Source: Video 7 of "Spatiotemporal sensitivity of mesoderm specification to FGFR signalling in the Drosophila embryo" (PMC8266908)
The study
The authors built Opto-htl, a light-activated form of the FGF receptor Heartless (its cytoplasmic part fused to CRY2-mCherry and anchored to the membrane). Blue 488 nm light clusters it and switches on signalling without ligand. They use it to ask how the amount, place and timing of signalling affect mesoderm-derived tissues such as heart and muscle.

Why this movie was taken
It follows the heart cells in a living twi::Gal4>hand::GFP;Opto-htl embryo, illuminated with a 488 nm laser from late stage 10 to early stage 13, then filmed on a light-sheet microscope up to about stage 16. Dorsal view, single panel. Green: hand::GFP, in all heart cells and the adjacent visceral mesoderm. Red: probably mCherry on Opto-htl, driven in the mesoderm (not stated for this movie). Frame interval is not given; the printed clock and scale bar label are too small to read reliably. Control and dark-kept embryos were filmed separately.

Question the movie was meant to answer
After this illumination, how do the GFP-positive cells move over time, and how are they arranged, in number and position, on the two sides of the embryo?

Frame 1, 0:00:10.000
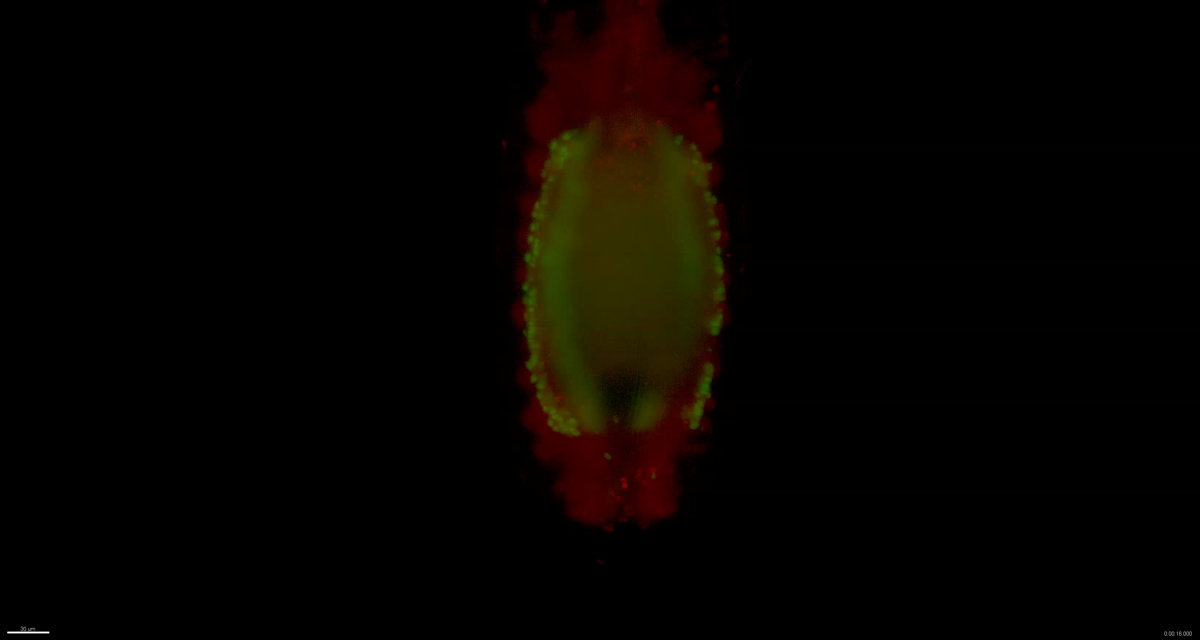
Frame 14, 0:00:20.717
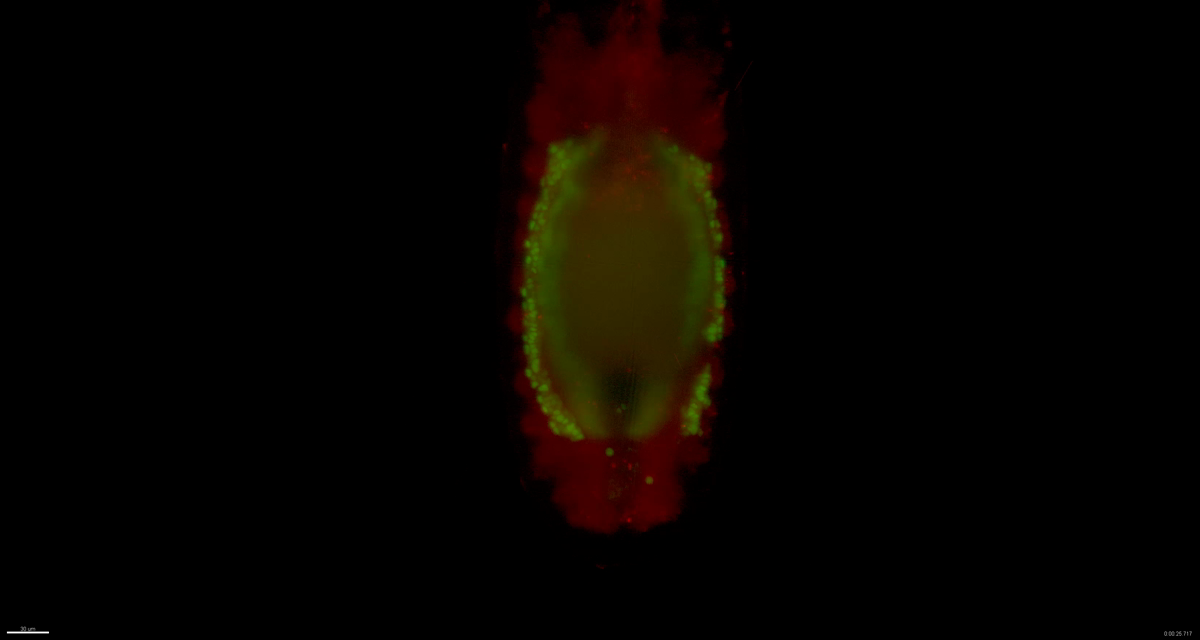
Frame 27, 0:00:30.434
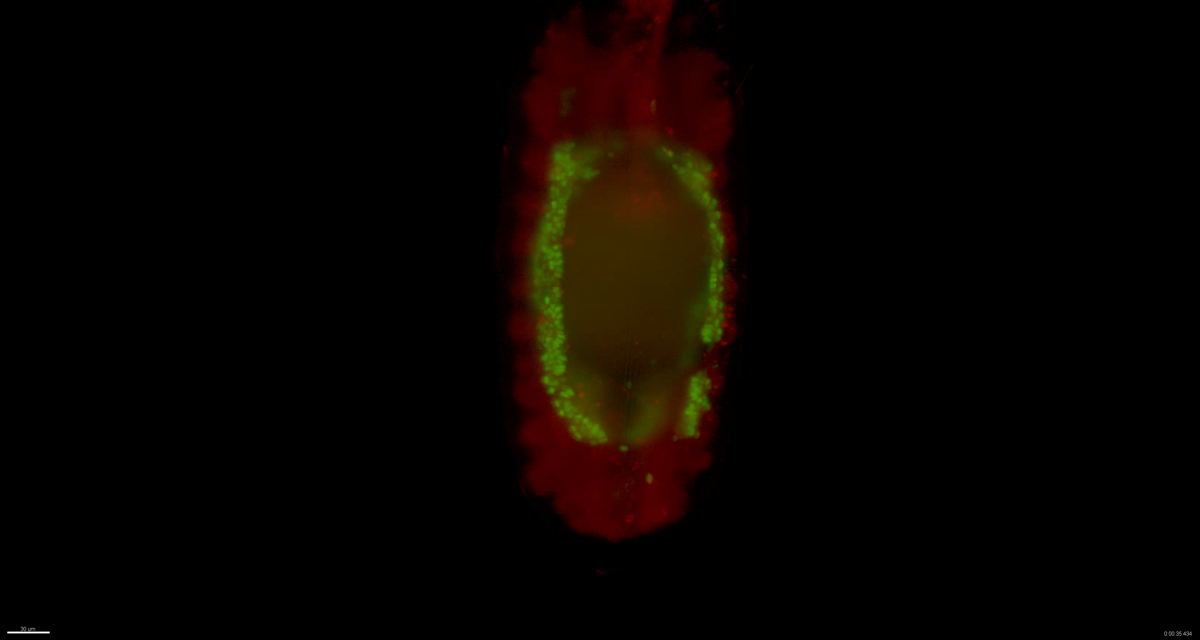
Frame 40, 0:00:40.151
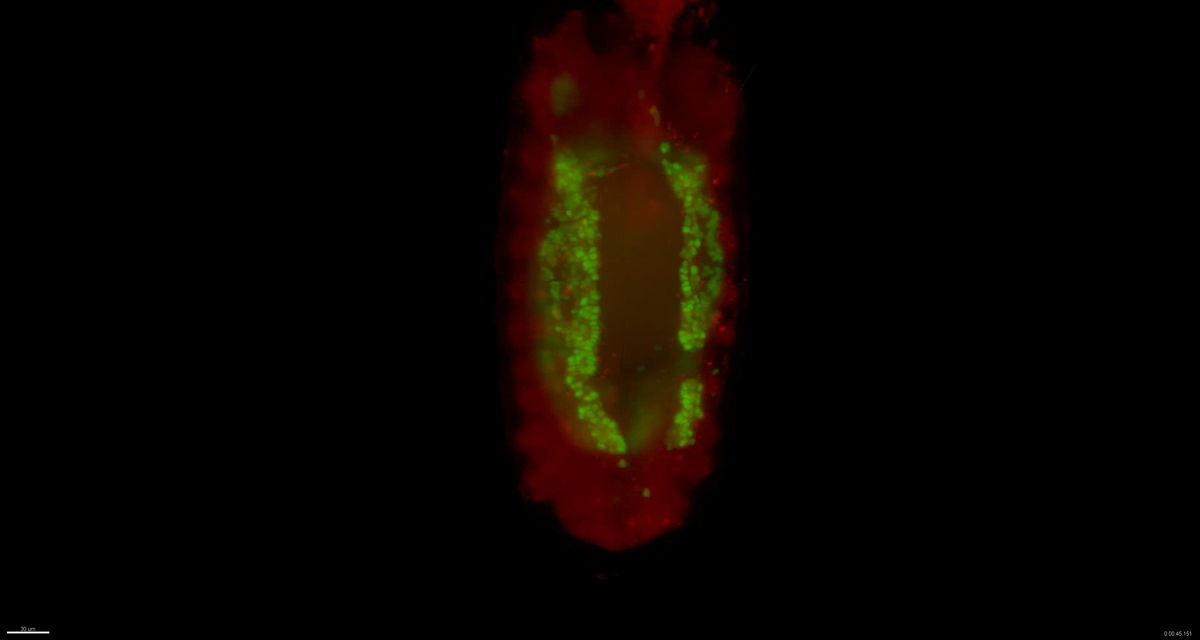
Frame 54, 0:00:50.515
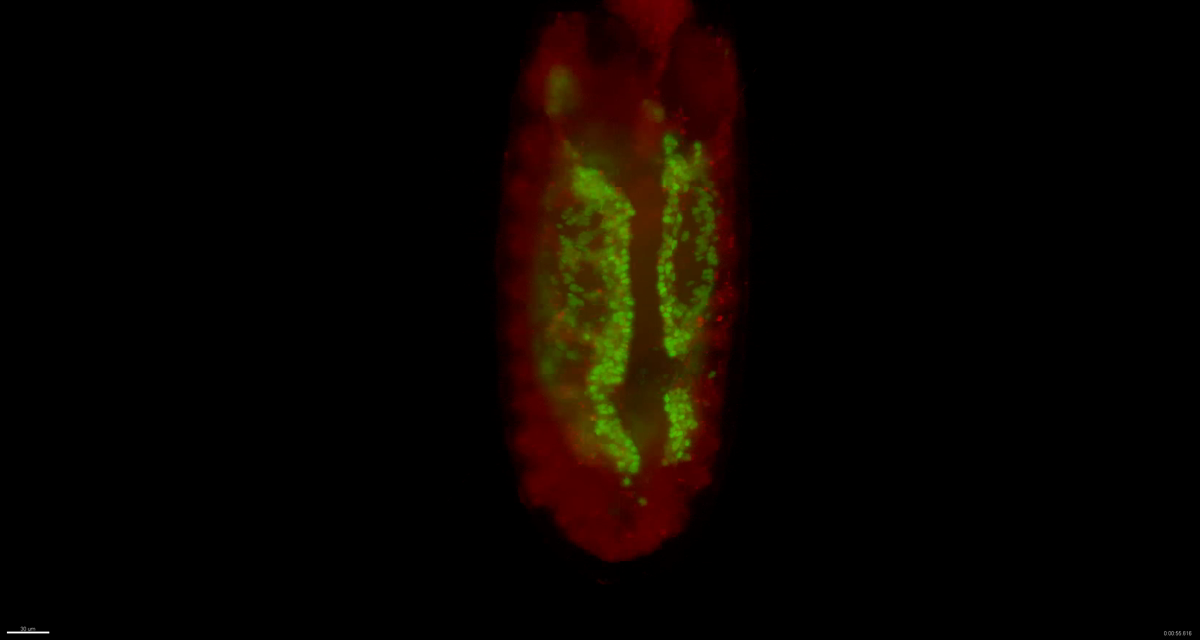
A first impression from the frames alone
The heart row carries a discrete, one-sided break that is present from the start and is never filled. The frames show a sharp-edged break about two-thirds of a segment long at frame 1. Nearby hand::GFP cells brighten, the row migrates and the opposite row arrives, yet no neighbour spreads into the break. From other work, Heartless signalling supports heart progenitor specification, so excess signalling would more simply give extra cells than a local deficit. One inference is that the light shifted a local group of cells to another fate or position. Another is that uneven timing or dose starved one hemisegment of normal patterned signalling. A chance defect in one embryo also fits.

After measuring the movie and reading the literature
One heart row has a lasting gap
In one filmed fly embryo whose FGF receptor was over-activated by light, one of the two rows of heart-forming cells has a gap that is there from the first frame and never fills; the paper already says of this movie that the heart became discontinuous.

Tests that would establish a cause could not be run: there is one illuminated embryo, no break frequency, no fate or death marker, and no film of the illumination. The numerical control also failed to separate cleanly: the same mask finds empty runs of up to 37 px in the control movie, although its rows look continuous by eye.

The observation itself holds, for 1 embryo and 1 of its 2 sides. The heart forms from two rows of cells that travel to the dorsal midline. Here the right-hand row is interrupted ahead of a posterior group in 21 of 21 sampled frames. The gap is 24-30 px until frame 50, roughly 0.6 of a segment, and 34 px or more in all 8 sampled frames from 60 to 95. The hole opens as the posterior group rounds into a clump and the partner row bows away. A lateral view of the same embryo shows it too, which argues against a focus artefact. At the end of that view the gap no longer scores as empty, probably because the other row lies behind it. The row first has several smaller interruptions, most of which close.

Whether cells are missing or merely moved is open. Behind the gap, detected peaks match the other side (19 against 18 at frame 50), but GFP area is only 0.65-0.80 of it, and peak counting is unreliable in packed tissue.

The most likely reading is patchy heart-cell specification caused by over-activation, followed by fragments that hold together and do not refill the space. That is inference. Sorting into the flanking clumps, cell death, or a chance defect are not excluded. The first reader's fate-shift and local-starvation ideas cannot be told apart here.

The source paper already reports the main fact: 'the heart structure even became discontinuous (Movie S6A, C)', and says that the two sides cannot correct each other's defects. Fig 4D shows another illuminated embryo with an isolated posterior island, whereas 0 of 8 hearts in Fig 5C and the illuminated side of Fig 4E show one. The dark movie has an early interruption that later disappears.

The nearest other result opened is PMC4725337, in which random heart hemisegments are missing when Htl function is reduced. A similar gap after excess signalling is a mild puzzle, but a single embryo cannot make it a finding. What remains unreported is descriptive: onset, size, side and late widening. Interest is low unless breaks are counted across embryos.

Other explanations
Origins: (1) cells specified but sorted or pulled into flanking clumps: thick clumps at both edges, rounding, closing of most smaller breaks; against, near full-size gap at frame 1 and right posterior GFP area below left. 0.3. (2) Heart cells present but hand::GFP negative: single reporter; against, no row appears there and a dark hole opens. 0.1. (3) Local death before filming: no marker. 0.1. (4) Optical artefact: against, two views, in-focus cells on both sides, gap moves with tissue. 0.02. Remaining 0.08: mixed or other. Cause, separately: (5) chance or genetic-background defect unrelated to light: 0.3, because n = 1 with no break rate. The first reader's 'fate shift' and 'starved hemisegment' are both sub-versions of failed specification and were not distinguishable.

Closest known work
PMC8266908 (source, opened): nearest; reports discontinuity for this very movie. Left over: onset at the first frame, roughly 0.6 segment size, one side, and late widening, all descriptive and from 1 embryo. PMC4725337 (opened, passages only): 16.25% of CHES-1-like;jumu double mutants lack whole rows of cardial cells in one or more random hemisegments, a defect tied to Htl and partly rescued by mesodermal Htl; differs in being loss of function and fixed embryos. PMC3155559 (opened, passages): ras1 gain of function; nothing on heart rows in the passages returned. PMC3305622, PMC7259718, PMC11698496: search listings only, not opened.

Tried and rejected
Early detectors split the gap through specks and gut mesoderm (largest empty runs 4-29 px); replaced by a size-filtered mask. No detector gave a clean negative in control S4a. The a check mask was unstable in S6c at frames 10, 14, 18 and 32 (runs of 68-285 px) and in S6b at frames 37 and 42 (70 and 84 px), so it does not prove S6b continuous; that rests on viewing. The claim that the posterior group has a normal cell number was dropped because peaks and GFP area disagree. No hours or micrometres are given: the clock is not acquisition time and the scale label could read 30 or 50.

